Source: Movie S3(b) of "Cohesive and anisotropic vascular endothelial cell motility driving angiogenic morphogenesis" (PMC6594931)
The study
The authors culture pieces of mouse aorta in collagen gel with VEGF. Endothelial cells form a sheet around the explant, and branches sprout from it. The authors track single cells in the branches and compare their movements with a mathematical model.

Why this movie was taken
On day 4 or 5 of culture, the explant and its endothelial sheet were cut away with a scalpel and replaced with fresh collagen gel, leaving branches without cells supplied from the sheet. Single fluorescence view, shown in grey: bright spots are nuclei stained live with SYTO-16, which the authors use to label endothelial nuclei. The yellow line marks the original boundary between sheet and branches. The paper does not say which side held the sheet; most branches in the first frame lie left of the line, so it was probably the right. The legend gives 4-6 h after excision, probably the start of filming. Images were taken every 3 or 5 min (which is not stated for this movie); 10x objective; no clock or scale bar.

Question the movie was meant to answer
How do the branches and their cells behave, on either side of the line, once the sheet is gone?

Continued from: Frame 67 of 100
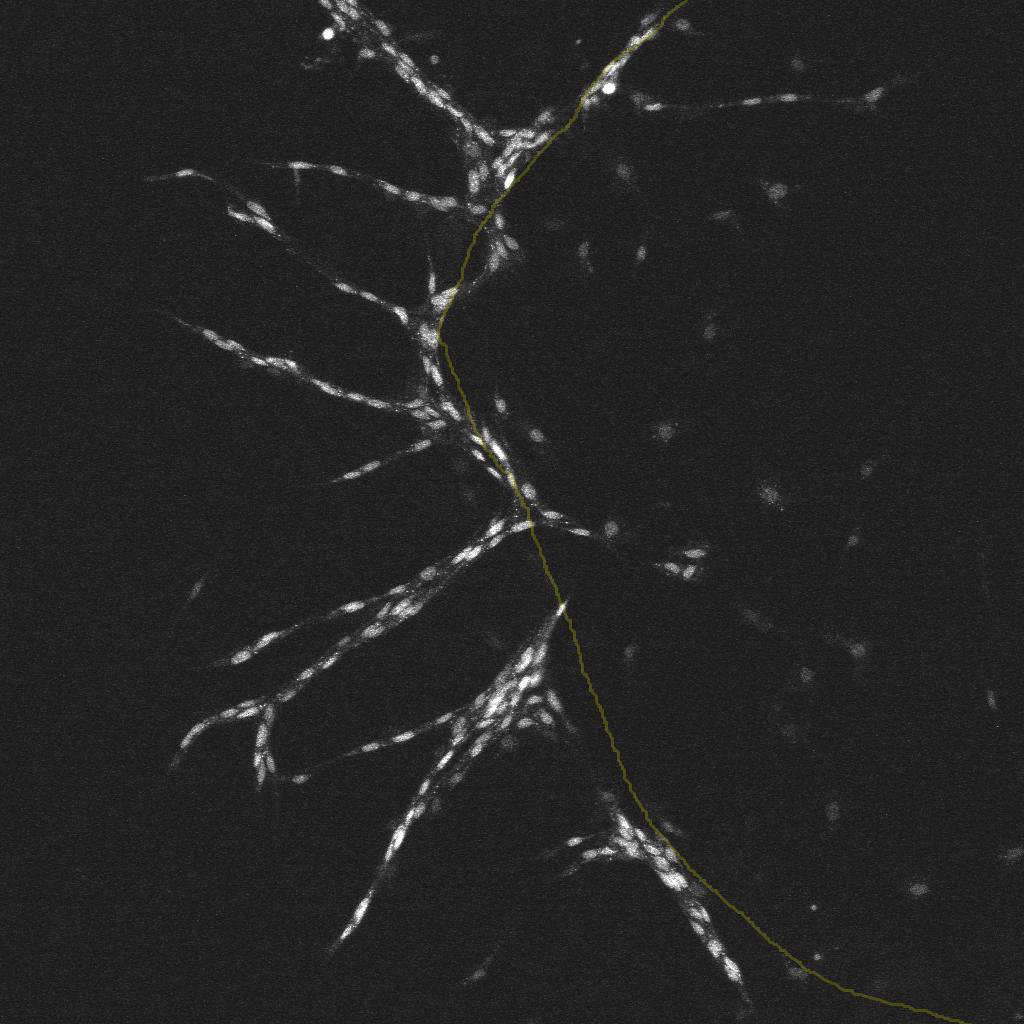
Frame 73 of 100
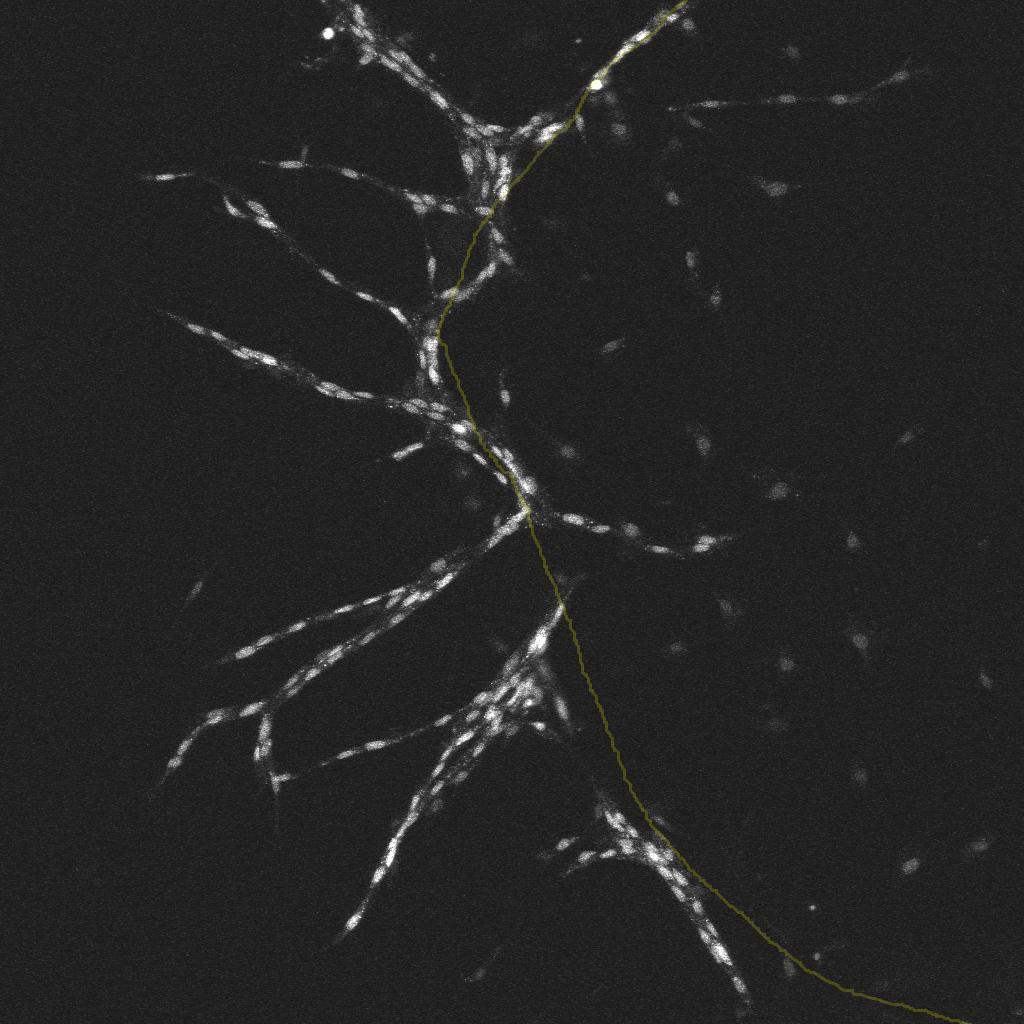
The detached network closes loops using cells it already has. The lower fork prong and the middle cluster's short branch meet: the once-dim cell between them closes the gap until nuclei run continuously across, fulfilling the joining I thought possible. The process projecting outward from that junction persists, and a nucleus now reaches its root. Cellular contact seems established; a shared lumen cannot be judged. A strand also again ties the climbing cell to the first branch, and elbow cells refill the bridge's lower limb.

In the presumed fresh gel, the lower sprout's bunched distal cells unfold into a file and rejoin those near the link while its leader advances, so its break was temporary. The free chain's rear now follows its leader, fitting front-led traction, but at least one cell peels off that rear end and joins the isolated cells, so the chain is also shedding members. The outgrowth along the cut line keeps lengthening.

Supply and advance still vary: followers fill the gap in the lowest long branch while its tip stalls, and the small sprout below the third branch retracts sharply. The bright round cell stays single, favouring death over division, though arrested mitosis remains possible.

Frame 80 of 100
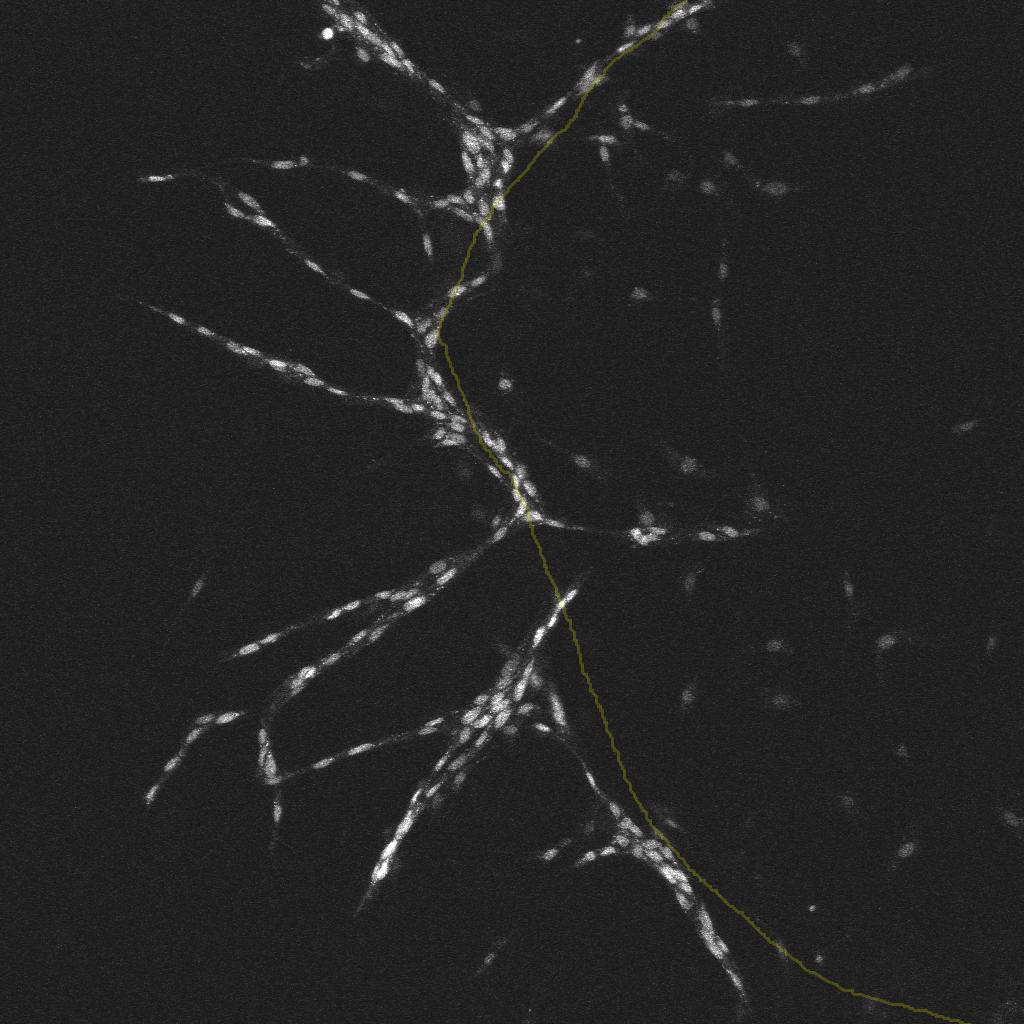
The network closes another loop: cells from the middle and lowest clusters now span the gap between them, and elongated nuclei occupy the strand, confirming the bridge I suspected earlier. At the earlier junction, a nucleus enters the outward process, so a meeting point can also start a sprout. The forked branch's upper prong advances but leaves only a faint link, if any, to its shaft. The outgrowth along the cut line reaches the edge of the view.

In the presumed fresh gel, the lower sprout's cells move outward and bunch behind the leader, leaving a nucleus-free thread to the cut-edge link, so followers are not being replaced. The free chain shortens as its rear catches up with a nearly stalled leader. Near the upper cluster, several cells spread processes off the strand. The bright round cell gives way to a small, shrinking dot just off the strand and never to two nuclei, so it most likely died.

Elsewhere the third branch lengthens, the lowest long branch retracts, and the small sprout is absorbed into its base. The climbing cell now hangs from the first branch, having lost its lower contact, while the bridge elbow empties and tightens.

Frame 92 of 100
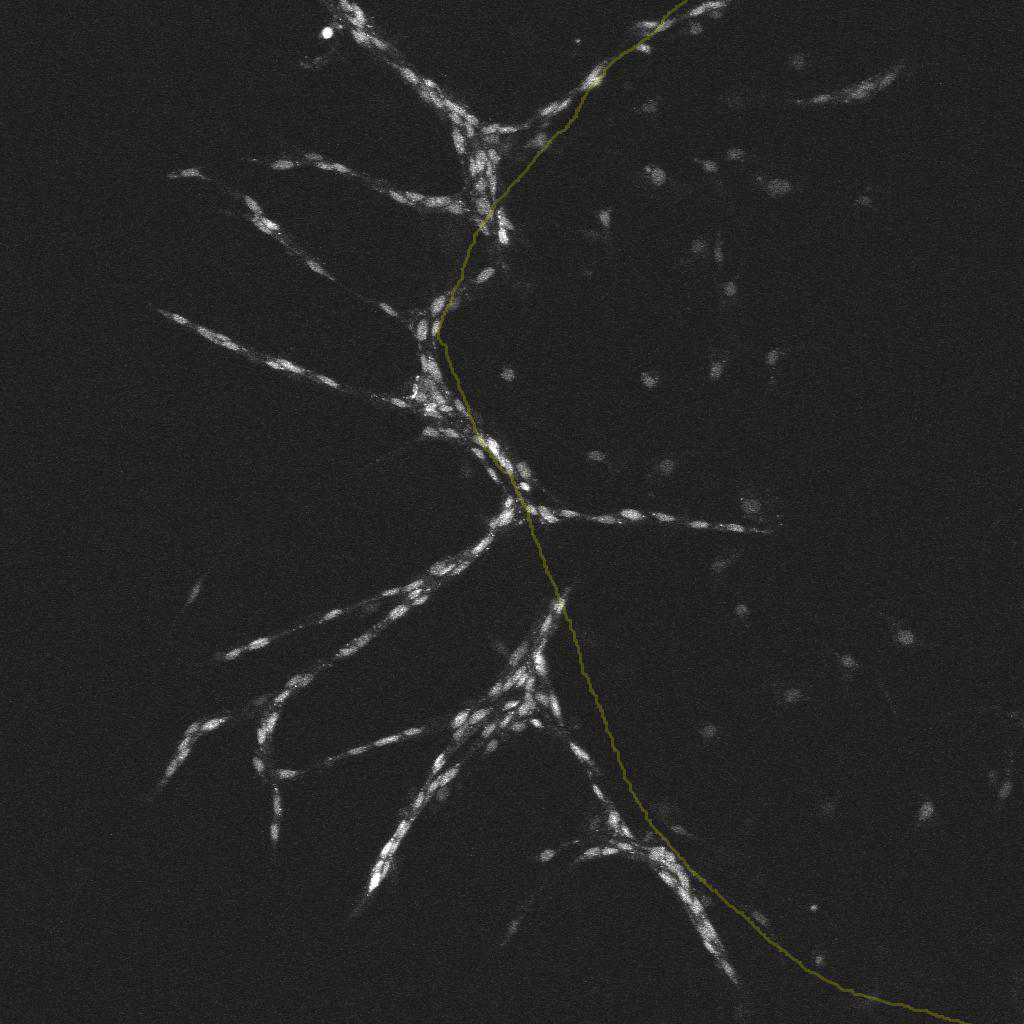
The network is now consolidating its links while most free tips stall or shorten. In the lower presumed fresh-gel sprout, bunched nuclei spread into an evenly spaced file and cells from the cut-edge link enter its base, so my view that followers were not being replaced no longer holds; its leader nonetheless hardly advances. The free chain keeps compacting as its rear catches up with a stalled leader, and cells beside the upper cluster scatter as dim, isolated cells.

Loops gain cells: nuclei fill the strand between the middle and lowest clusters, and another restores the upper fork prong's connection. The bridge appears to break, however, leaving one nucleus between its withdrawn ends.

The second branch's leader retreats and a gap opens in its shaft, as the climbing cell merges into the first branch. An irregular bright patch at the third branch's base may be a fragmenting, dying nucleus. A loose cell approaches the lowest cluster's side sprout, with a faint process toward it.

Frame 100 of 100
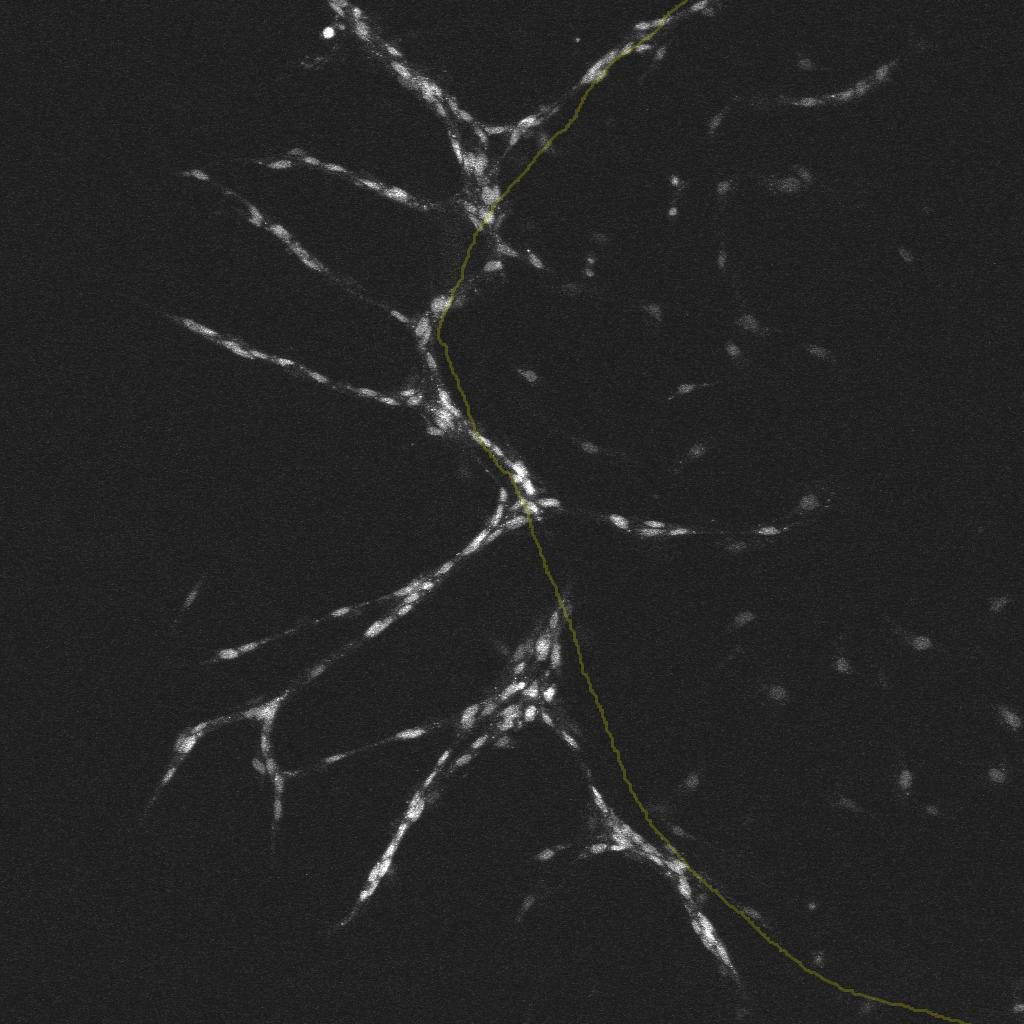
The cut edge is still producing outgrowth at the end of the movie, but supply along it remains intermittent. Cells at the bridge elbow send a new process into the presumed fresh gel, and a nucleus enters it; another stays below the elbow, nearer the opposite end, so the bridge may be re-forming. The lower sprout bends its tip toward an outlying dim cell and now appears strung to it, while a nucleus-free stretch reopens near its base. The free chain lengthens backward, its cells back in single file, with a strand toward a trailing cell, so front-led traction no longer explains it alone.

Two isolated cells there become compact bright spots, then close pairs, probably dividing. The irregular patch at the third branch's base broke into dots and vanished, supporting death.

On the branch side, the fork's upper prong, now firmly joined, and the middle cluster's long branch advance, while the third branch slips back. Without the sheet, cells keep redistributing, and growth stays local and reversible.

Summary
Isolated aortic branches remain motile, cohesive cell collectives: leaders extend processes, followers slide along the shafts in both directions, and existing strands serve as tracks. Frame intervals are not stated, so 100 frames span about 5 h (3 min) or 8 h (5 min). By frames 4-14, cells stream through the cut-edge bridge and the upper boundary cluster begins a sprout into the presumed excised side. That sprout is a long single file by frame 36, but detaches around frame 60 and persists as a free chain to the end. The same cluster then builds a further outgrowth along the cut line, from about frame 47 until it leaves the view near frame 80. A second fresh-gel sprout, made by a cell that left the cut edge around frame 27 and followers behind it, stands by frame 41, breaks apart, rejoins by frame 73 and remains at frame 100. On the branch side, tips advance, stall and retract, but most finish farther out, and a forked tip becomes a branch point. Links to neighbouring clusters form by frames 73-80. Meanwhile once-crowded trunks and shafts thin, so lengthening probably draws largely on cells already present; a few divisions add some, clearest in the uppermost branch (frames 13-16) and the lower paired arm (frame 37).

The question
Without the sheet, branches keep moving and most still elongate on their original side. Between frames 1 and 100 the leading nucleus ends roughly 70% farther from its base in the second branch, 50% in the forked lower arm, 30-40% in the uppermost and lowest long branches, and about 15% in the third branch and upper paired arm; the small sprout is absorbed. Across the line, cut-end cells also lead outgrowth into the presumed fresh gel (frames 18, 36, 67, 100). Cells therefore travel both ways, and continuous sheet supply is not required for hours of elongation. The movie answers this clearly in kind but only partly overall: the sheet's side is inferred, there is no uncut branch for comparing rates, cells could not be followed completely, and the upper trunk leaves the field, so outside supply there is possible.

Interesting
1. The lower fork prong meets the middle cluster's branch (frames 64-73). A new process is visible at the meeting point by frame 67, as the first strands touch, and a nucleus has moved into it by frame 75. Contact may create a new leading site. I am confident of the contact but not of a shared lumen. Membrane and VE-cadherin reporters with three-dimensional imaging, plus dye perfusion, would test this.

2. The detached upper chain stays linked from frame 60 to frame 100, advancing, losing at least one cell from its rear, compacting and then stretching backward. Cohesion may not need an anchored base. I am fairly sure it detached, though a link could lie out of focus. Deep imaging, laser cutting and traction microscopy would show which cells pull.

3. Isolated dim cells become more numerous in the presumed fresh gel: between the two sprouts, detectable spots rise from about 4 in frame 1 to 12-13 by frame 50 and about 25 in frame 100. Some are shed from strands or the free chain and some divide there; others may be explant cells entering from another depth. The increase is clear; identity is uncertain, since SYTO-16 alone does not prove endothelial origin. Endothelial lineage labelling, pericyte and fibroblast markers, and tracking through depth would distinguish these.

